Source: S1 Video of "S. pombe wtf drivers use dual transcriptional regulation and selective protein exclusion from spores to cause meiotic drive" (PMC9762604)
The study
Wtf4 is a selfish gene of Schizosaccharomyces pombe that makes two proteins, a poison that kills spores and an antidote that rescues spores inheriting the gene. The authors tag the two proteins and study how their expression and localization are regulated.

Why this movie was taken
To follow both proteins in living diploid cells induced to undergo meiosis and form spores, in nitrogen-free medium in a microfluidic plate at 25 °C. Column A: mCherry-wtf4/wtf4poison-GFP diploid (antidote tagged at its N-terminus; this allele also makes untagged poison). Column B: wtf4antidote-mCherry/wtf4poison-GFP diploid (antidote tagged at its C-terminus; this allele makes no poison). Rows, top to bottom: transmitted light (TL), GFP (poison), mCherry (antidote), and merge with TL (GFP cyan, mCherry magenta). 115 frames, 10 min apart, about 19 h; no clock is printed. Scale bar 4 µm. Same acquisition settings, but displayed brightness and contrast differ between videos.

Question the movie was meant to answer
When and where does each tagged protein appear during meiosis and spore formation, and does the antidote signal depend on which end is tagged?

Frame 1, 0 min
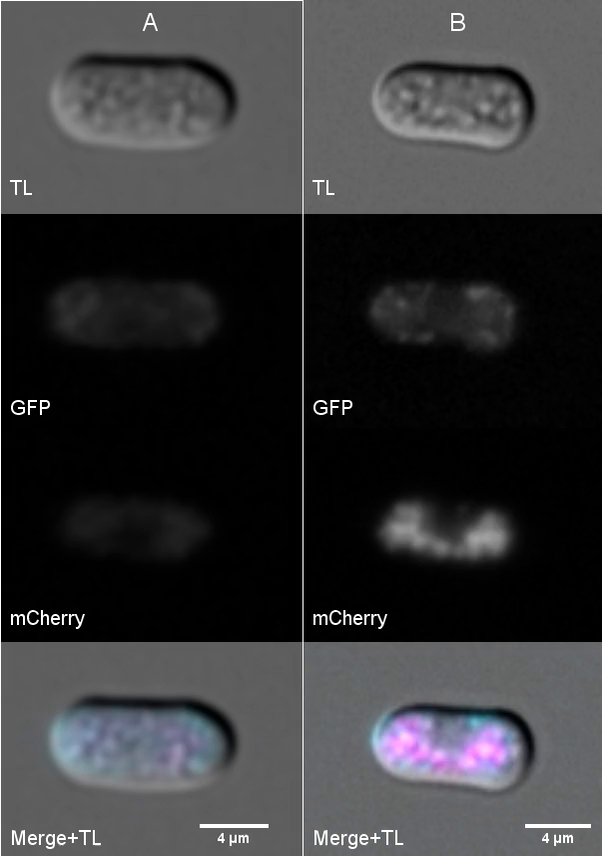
Each column holds one diploid fission yeast cell, which nitrogen starvation pushes out of growth and into meiosis. The diploid nucleus replicates its DNA, recombines and divides twice, and forespore membranes then enclose the four products as spores inside the mother cell, the ascus. wtf4 exploits this: its poison can reach all the spores, while those inheriting the gene are rescued by antidote. From other work, the two proteins come from alternative transcripts and share most of their sequence, but the antidote has an extra N-terminal segment. The movie asks when each protein appears, where it goes, and whether the tagged end changes what is seen of the antidote.

Both cells are still undivided rods without spores, so they are before the meiotic divisions, though the exact stage cannot be read without a nuclear marker. C-terminally tagged antidote is already abundant in cell B, in clumps toward both ends joined along one side, probably vacuoles or endosomes, around a dark central area that is probably the nucleus. In cell A the N-terminally tagged antidote is faint and diffuse; display scaling may exaggerate the difference. Poison-GFP is weak in both, with peripheral specks in B, and could be low expression or autofluorescence.

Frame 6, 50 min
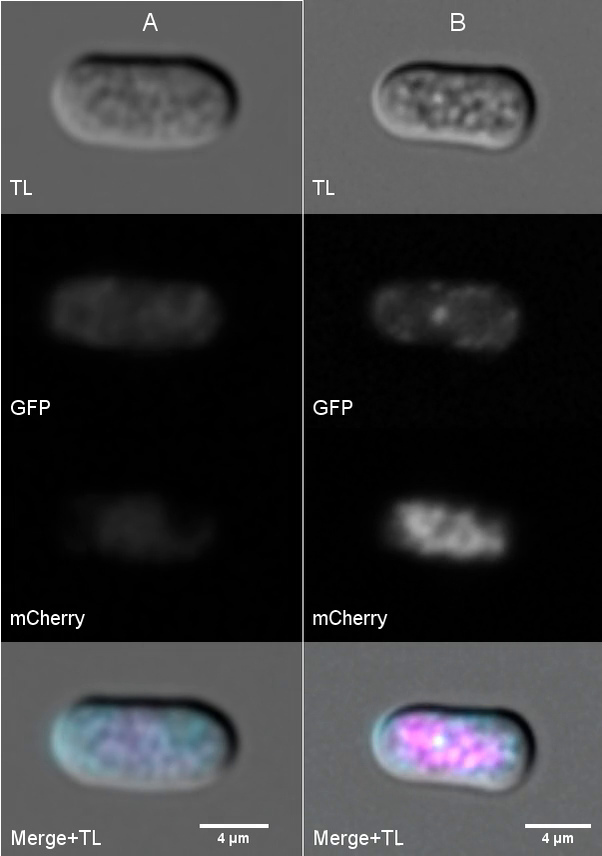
Both cells have probably gone through meiosis I: a single central nucleus would have split, with the daughters moving apart and the vacuole-like compartments refilling the middle. In cell B, antidote clumps flank the dark central zone through 30 min; the gap slants at 40 min, and by 50 min antidote compartments occupy the centre while the extreme ends are thinner in signal. Cell A's faint antidote makes the same shift about 10 min earlier, from dim-centred at 20 min to concentrated mid-cell at 30-40 min, with dark patches toward the ends. Without a nuclear marker, nuclear drift or a change of focal plane remains possible, but the similar rearrangement in both cells favours division.

Antidote is being redistributed here, with no clear sign of new synthesis in either cell. Poison-GFP begins to climb in cell A from about 40 min, reaching roughly a third above its starting level by 50 min while antidote stays level, so poison synthesis may be starting, although autofluorescence could also rise. Cell B's poison has risen only about 10%; its streak at 40 min and central spot at 50 min overlap antidote and could be a small poison cluster or an autofluorescent granule. Neither cell shows spores yet.

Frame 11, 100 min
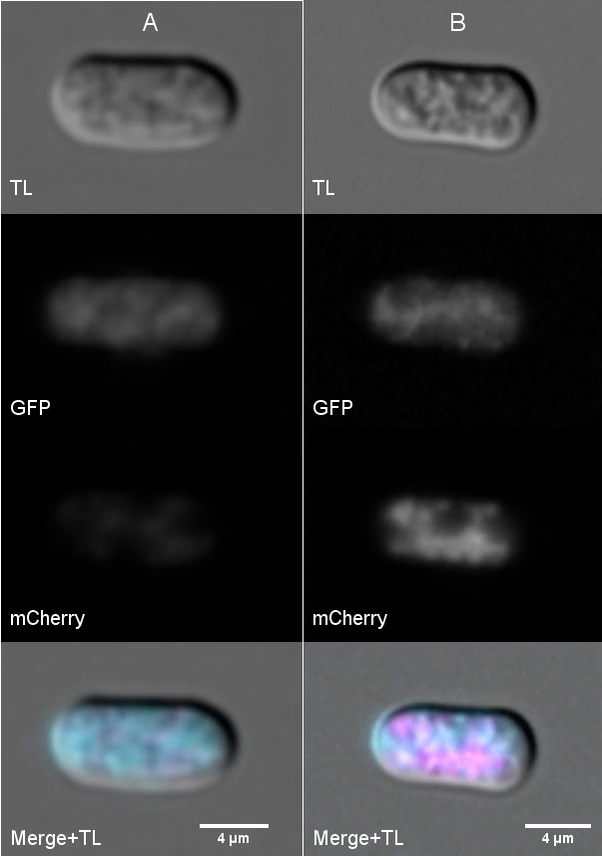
Both cells are probably now in or just past meiosis II, with nuclei taking new positions and displacing the antidote compartments. In cell A, the faint central antidote holds until 70 min, then by 80-90 min spreads into arms reaching both ends, leaving dark notches that could be nuclei. Cell B follows slightly later: a dark pocket surrounded by antidote grows near one end through 90 min, then by 100 min the gap lies mid-cell and antidote fills both ends and one side. The two rearrangements are about 50 min apart in each cell, close to the interval between the meiotic divisions measured with a histone marker in other work (PMC8061692). The nuclei are unmarked here, so vacuole movement or focal drift could contribute, and four products cannot yet be counted.

Poison-GFP is rising in both cells and by 100 min stands at about twice its starting level in A and one and a half times in B, while antidote gains in neither. This fits poison accumulating through the divisions, as reported in other work (PMC5478261), although increased autofluorescence would look similar. It is still diffuse and mottled. In cell B the central spot fades soon after 50 min, so it was not a lasting poison cluster. Neither cell shows spore outlines.

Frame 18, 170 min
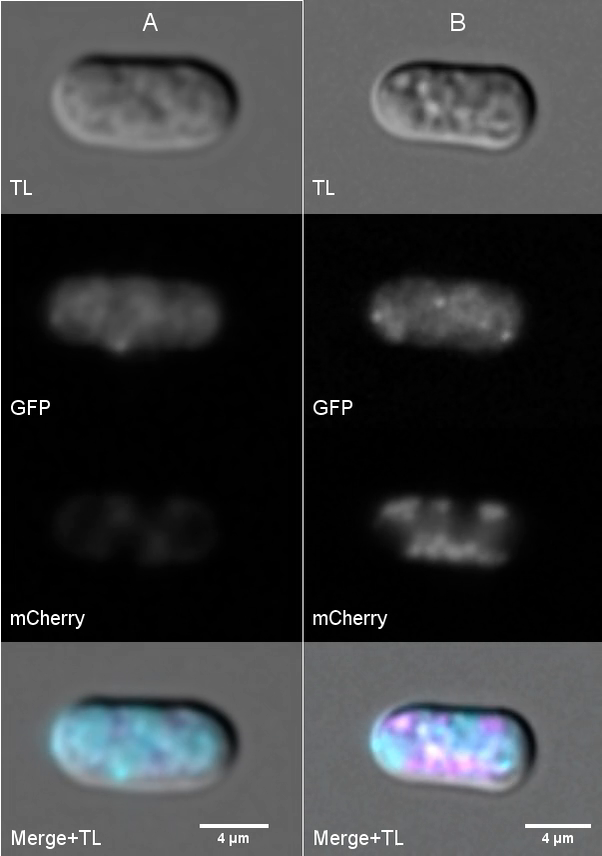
Both cells have probably finished the nuclear divisions, and forespore membranes may now be enclosing the four nuclei and some cytoplasm, squeezing vacuole-like compartments into the leftover space. In cell A, the faint antidote from about 120 min outlines four rounded dark pockets, one near each end and two staggered mid-cell, as expected for four nuclei or young prespores. In cell B, antidote is still shifting until about 130 min; from 140 min it holds one arrangement, with clumps pressed along both long sides and dim pockets between them and at one end. This stability fits prespores taking fixed positions, but neither membranes nor nuclei are labelled, and transmitted light shows no clear spore walls.

Poison-GFP keeps accumulating in both cells, by about a fifth in A and a third in B since 100 min, and now stands at more than twice its starting level in both. It remains mostly diffuse. Cell A gains a spot at its mid-cell edge that persists from 150 to 170 min, lying in a gap in the antidote, so it could be poison beginning to cluster without antidote, or an autofluorescent granule. Cell B shows several sharp specks at 170 min, too recent to call lasting. C-terminally tagged antidote becomes more confined, with no gain.

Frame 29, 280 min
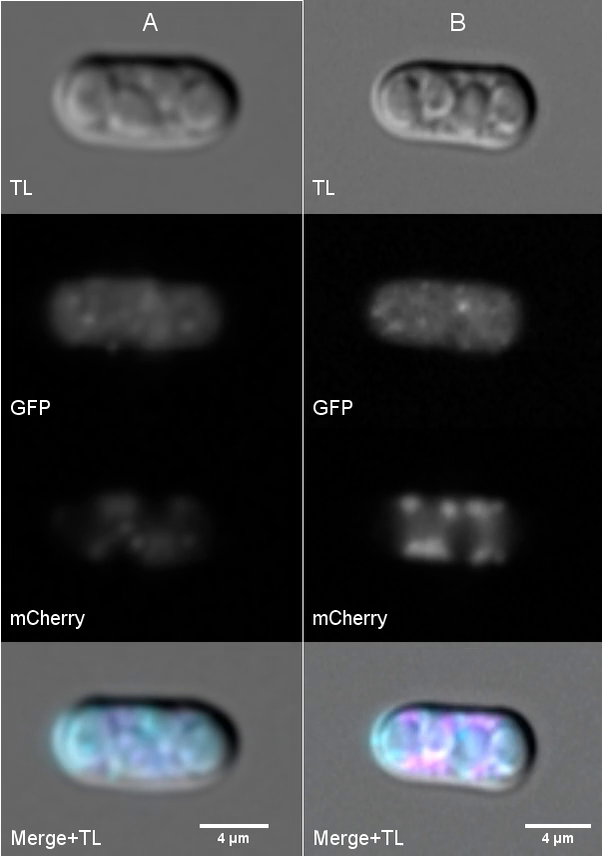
Both cells are now visibly forming spores: forespore membranes have probably closed around the nuclei, and early wall material is beginning to give the spores optical edges. Little moves until about 220 min, then rounded outlines sharpen from 230-240 min. By 280 min cell B holds what look like four bodies in a row, and cell A at least three, with a fourth possibly out of focus.

As the spores round up, they probably push the mother's vacuole-like compartments into the leftover ascus cytoplasm. In cell B, C-terminally tagged antidote leaves one end by 240 min, and its continuous band along one side thins and splits around 260-280 min, leaving clumps largely at the margins between spores, with only dim signal across them. Much of this antidote therefore seems to lie outside the spores.

The balance of the two proteins changes here. Poison-GFP peaks at about 190 min in cell A and 220 min in cell B, then begins to fall, suggesting that synthesis slows or no longer outpaces turnover and bleaching. Cell A's N-terminally tagged antidote starts rising at about 200 min and gains roughly half by 280 min, first in broad patches at the spore margins, then also in small dots. New antidote synthesis would explain this, though vacuolar autofluorescence could contribute. Poison specks come and go, including cell A's edge spot.

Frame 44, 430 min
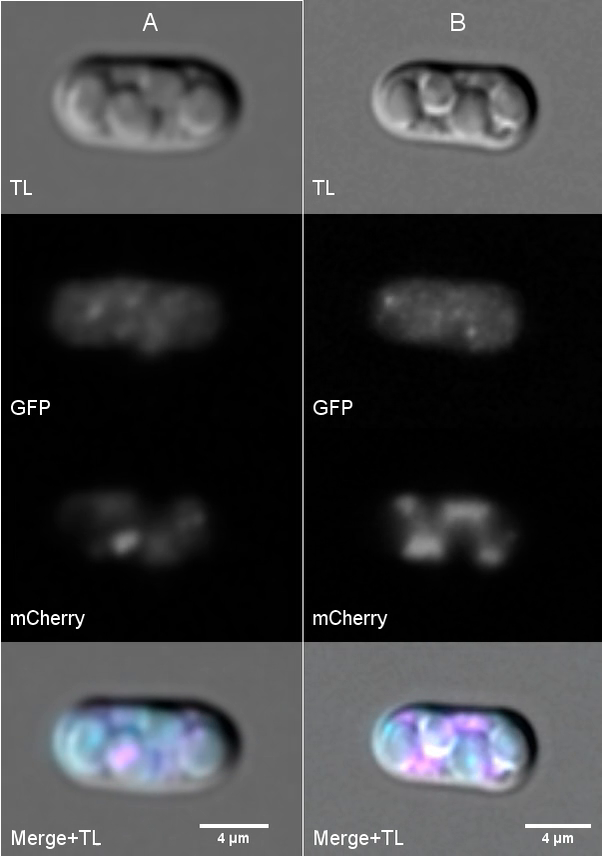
Cell A has probably begun making N-terminally tagged antidote inside spores. A focus appears within one inner spore at 290 min, dims at 300, returns at 310 and is lasting from 330 min, then brightens and enlarges through 430 min; a fainter one appears in the spore at one end from about 300 min and stays weak. The whole cell's antidote signal grows by nearly half, including the broad patches between spores, so more antidote is present, beyond simple gathering. Only two of the four spores should inherit this allele, so two foci would fit expression from the spores' own genomes, although antidote carried over from the mother cell could also join them.

Poison-GFP keeps falling overall, but a small poison spot coincides with each of these antidote foci from about 290-310 min and often moves with it. In other work, poison colocalizes with this tagged antidote in spores (PMC7591262), so antidote may be capturing poison, although optical crosstalk could contribute. Another poison spot lies in the end spore that lacks an antidote focus.

Cell B's C-terminally tagged antidote remains mostly in the gaps between spores, where neighbouring clumps fuse along one side by about 330-390 min, and no comparable new focus appears inside a spore. Maturing walls probably sharpen the spore rims in both cells.

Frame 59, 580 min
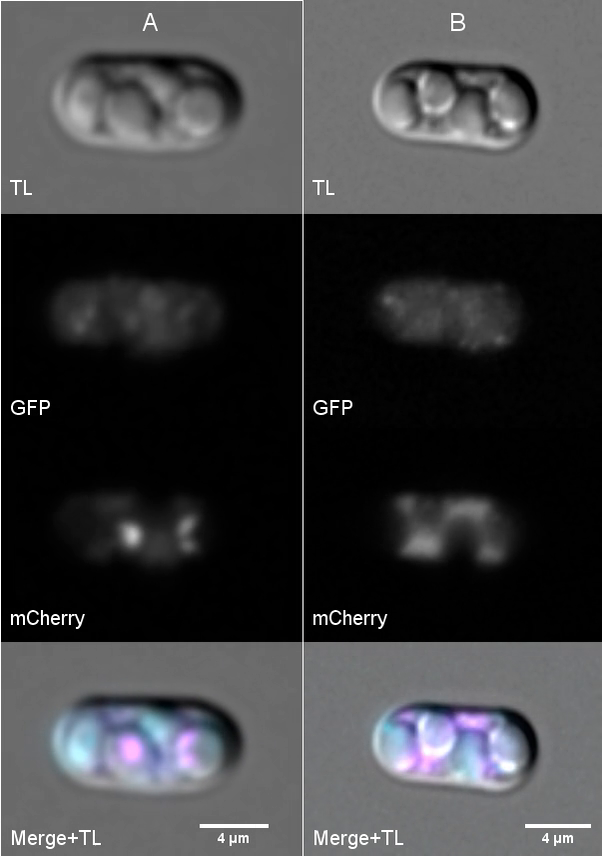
Cell A now accumulates N-terminally tagged antidote at two prominent sites, which strengthens the case for expression from the spores' own genomes. The inner spore's focus loosens into several lobes from about 480 to 520 min, then returns as a compact, brighter body from 530 min. The end spore's weak focus sharpens from 470 min and by 510 min becomes a two-lobed, curved cluster along the edge facing the inner spore, holding that shape to 580 min. The other spores stay faint, as expected if only two of four inherit the allele. The curved cluster might, however, lie just outside the spore wall, and carried-over antidote could still be gathering.

Poison-GFP weakens overall, yet it marks both antidote bodies faintly and repeats their shapes, including the end spore's curve. This suggests that the two proteins share one structure. In other work, antidote helps send poison assemblies to the vacuole (PMC7591262), so these bodies may be vacuolar. The end spore without antidote keeps a brighter, two-lobed poison body of its own, which has no antidote counterpart, so poison can also cluster where antidote is not seen.

Cell B's C-terminally tagged antidote stays between the spores, with no clear new focus, probably older, mother-cell protein persisting.

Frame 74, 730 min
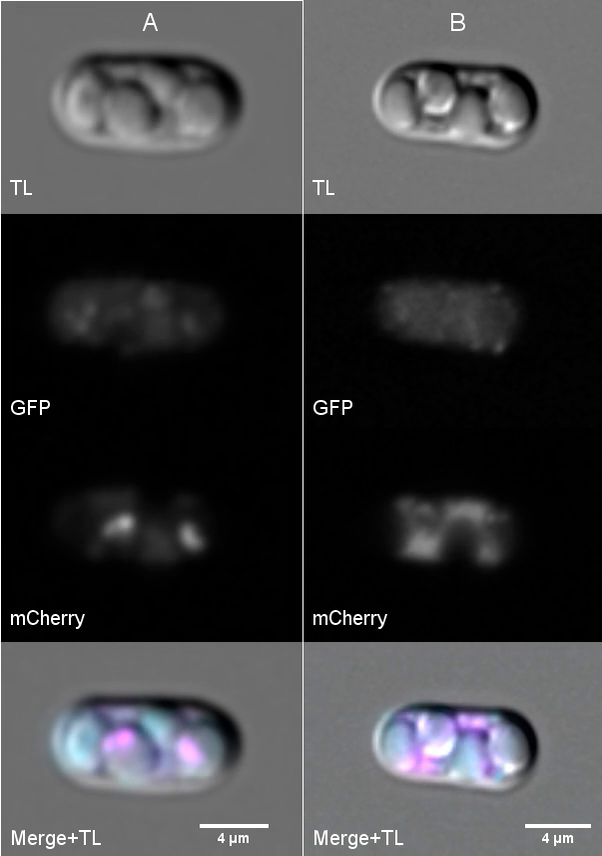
Cell A's two antidote bodies are now being remodelled more than enlarged. In the end spore, the two-lobed cluster has merged into one body by 590 min, then alternates between compact and elongated shapes. In the inner spore, the focus stretches and shifts from mid-spore toward one edge by 700-730 min. Poison-GFP follows these changes, most clearly in the end spore, where its peak stays close to the antidote's. Shared movement inside fixed spore outlines suggests both proteins are cargo of one mobile compartment, perhaps vacuoles that fuse and change shape, although rotation or focal drift could contribute. The end-spore body now overlaps the spore's interior, which weakens the earlier idea that it lay outside the wall. Cell A's total antidote signal has levelled off, so synthesis may have slowed or be balanced by turnover. The opposite end spore keeps its own lasting poison body without antidote.

Cell B's C-terminally tagged antidote keeps its place between spores, but faint, shifting foci appear from about 600 min at the near edge of one end spore and over the inner spore one place away from it. They may be late antidote in two inheriting spores, or small vacuoles at their margins. Peripheral poison specks in cell B come and go, without matching the antidote clumps.

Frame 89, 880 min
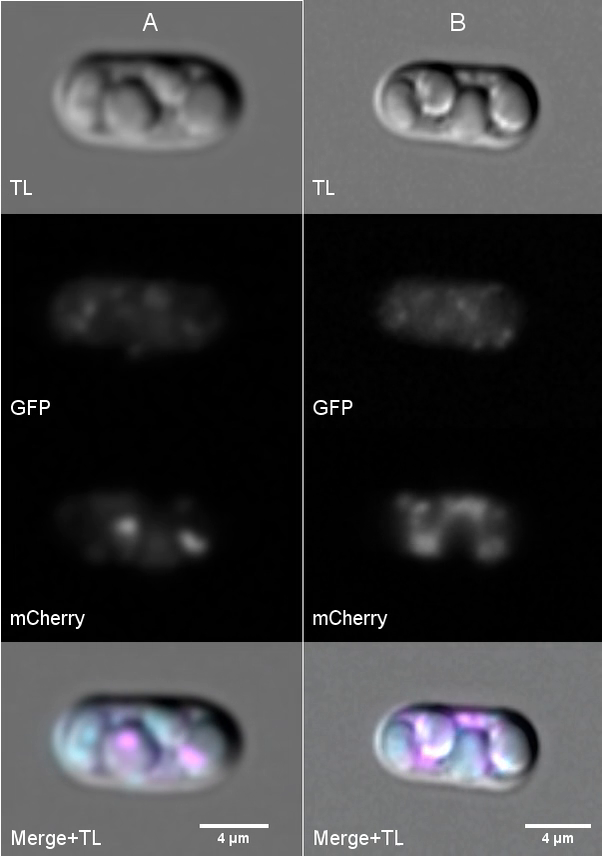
Cell A's two spores still keep antidote in one compact body each, moving and reshaping within spores whose outlines hardly change. The inner spore's body sits stretched near the spore edge at 730 min, stays there as a shorter form through about 830 min, then rounds up and returns toward mid-spore by 880 min. The end spore's body tilts and lengthens from about 780 min, without splitting. The return inward argues against antidote fixed to the spore wall and fits cargo in a mobile, probably vacuolar, compartment. Cell A's antidote dims by about an eighth, so any synthesis no longer outpaces turnover or bleaching. Weak poison-GFP still marks the end-spore antidote body and, more faintly, the inner one, while the antidote-free end spore keeps its separate poison body.

Cell B's C-terminally tagged antidote stays mostly between the spores; its clumps contract a little by 880 min, perhaps as leftover ascus cytoplasm degrades. The small foci at an inner spore and an end spore become clearer: the inner spore's forms an arc along its edge from about 750 min, while the end spore's is most distinct around 780-850 min and fades by 880 min. They could be antidote inside two inheriting spores, but their edge positions leave that open. Poison specks in cell B are weak and do not track these foci.

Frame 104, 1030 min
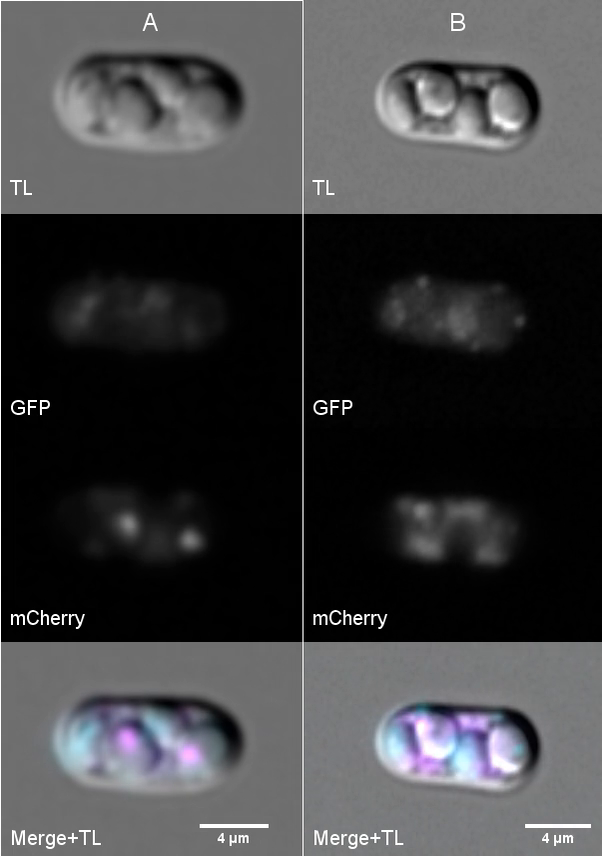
Cell B's poison-GFP may now be sorting by spore. At about 900-910 min a diffuse haze rises quite abruptly in the inner spore next to one end spore and, less strongly, in the end spore at the opposite end of the ascus; the first gains about a third by 1000 min. These are the first and third spores along the row. Two of four spores should inherit the poison-GFP allele, so this could be late expression from their own genomes; carried-over poison, autofluorescence or a small spore rotation could look similar. A bright peripheral poison speck also appears at about 910-920 min beside the other inner spore and persists. In cell A, poison likewise favours the two spores without antidote bodies, without rising, and still faintly marks the end-spore antidote body.

Cell A's end-spore antidote body shortens from its tilted shape into a rounded one by 960 min and stays compact, while the inner body remains near mid-spore. Both dim slightly, through turnover or bleaching.

Cell B's C-terminally tagged antidote also fades and softens between spores, but the arc in the inner spore without poison haze condenses into a compact focus that becomes brighter than its surroundings. This complementary pattern supports allele segregation. Spore outlines hold, but this does not show which spores are viable.

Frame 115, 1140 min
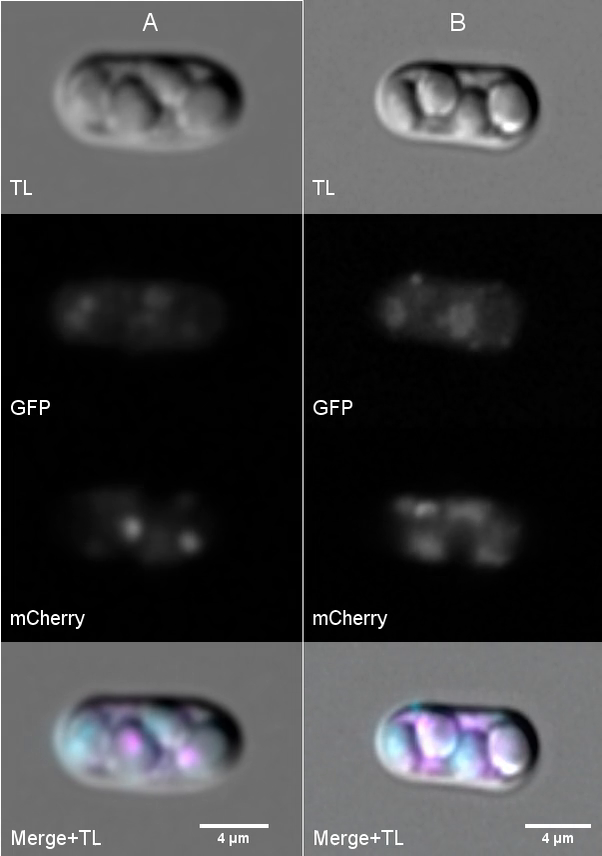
Both asci have reached a near-steady state, with spores still held inside an intact mother wall. In cell B, the poison-GFP haze stays in the same inner and end spores through 1140 min, which favours a real difference between spores over a passing focus change, though it no longer rises. The peripheral speck at one end fades after about 1070 min, so it was not a stable poison assembly, whereas the speck beside the other inner spore persists. That inner spore's C-terminally tagged antidote focus brightens further and becomes the strongest antidote site in the ascus while the clumps between spores fade, consistent with late accumulation in an inheriting spore. Cell A's N-terminally tagged antidote remains one compact body in each of two spores, shifting slightly and dimming.

Across the movie, the tagged end coincides with a clear difference in antidote signal: C-terminally tagged antidote is present before the divisions and stays mainly between spores, with a small late focus in a spore, whereas the N-terminally tagged form is faint early, rises from about 200 min and concentrates in two spores. With one cell per genotype, cell-to-cell variation or altered expression of the tagged alleles could contribute. Spore survival is not tested here.

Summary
A diploid starved of nitrogen makes spores from its four meiotic products. wtf4 poison can reach all four, while antidote rescues those that inherit the gene. Both cells start undivided. Their antidote compartments rearrange until about 120-140 min, in two steps about 50 min apart, probably as unmarked nuclei divide. Spore outlines become visible at 230-280 min and then change little. Poison-GFP rises diffusely from about 40-60 min to more than twice its starting level in both cells, peaks at 190-220 min as spores begin to form, then declines through turnover or bleaching.

C-terminally tagged antidote (cell B) is abundant at 0 min in probable vacuoles or endosomes, and stays mainly in leftover cytoplasm between spores, dimming slowly; a small focus later brightens in one inner spore. N-terminally tagged antidote (cell A) is faint until about 200 min, then rises to about two and a half times its early level by 570 min. Foci appear in two spores from 290-300 min and become two prominent bodies by about 530 min. Weak poison-GFP sits in both and follows their shape changes, as expected for shared, probably vacuolar cargo. From about 910 min, cell B's poison haze marks two spores. Spore viability is not shown.

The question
The movie answers this partly. Tagged antidote differs plainly: the C-terminal form is present before the divisions (0 min) and stays mainly between spores (430-1140 min), whereas the N-terminal form is faint early, rises as spores form (from 200 min) and concentrates in two spores (430, 880 and 1140 min). Poison rises before and during the probable divisions, ahead of N-terminal antidote. It later persists as weak signal on cell A's antidote bodies, as a separate body in an antidote-free spore, and as haze in two of cell B's spores. Exact onset is uncertain because autofluorescence and crosstalk were not measured, and C-terminal antidote onset precedes the movie. One cell per allele, differing also in untagged poison production, cannot show that tag position alone causes the difference.

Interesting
1. Marked spores alternate along both asci. Cell A's antidote occupies the second and fourth spores, with poison favouring the first and third; cell B's poison haze also favours the first and third, with small antidote foci at the second and fourth. Neighbouring spores in each half are usually meiosis II sisters (PMC6823302), so a crossover between centromere and locus could explain alternation; nuclei or spores changing places could too. Confidence: moderate for A, low to moderate for B. Test: allele-linked and centromere-linked spore markers plus labelled nuclei, in many asci.

2. C-terminally tagged antidote persists between spores for over 14 h. Mother-cell antidote may be excluded from spores, or mCherry may outlast degraded antidote in vacuoles. Confidence: high for location, low for cause. Test: vacuole and forespore membrane markers, immunoblots for free mCherry, and photoconvertible tags.

3. Cell A's poison spots coincide with antidote foci almost as soon as these appear (290-310 min), and in the end spore antidote strengthens hours after the shared spot is first seen. Antidote may be delivered to existing poison assemblies, or both may enter one vacuole. Confidence: moderate for coincidence, low for order. Test: single-label controls for crosstalk, z-stacks with a vacuole marker, and photobleaching after spore closure.

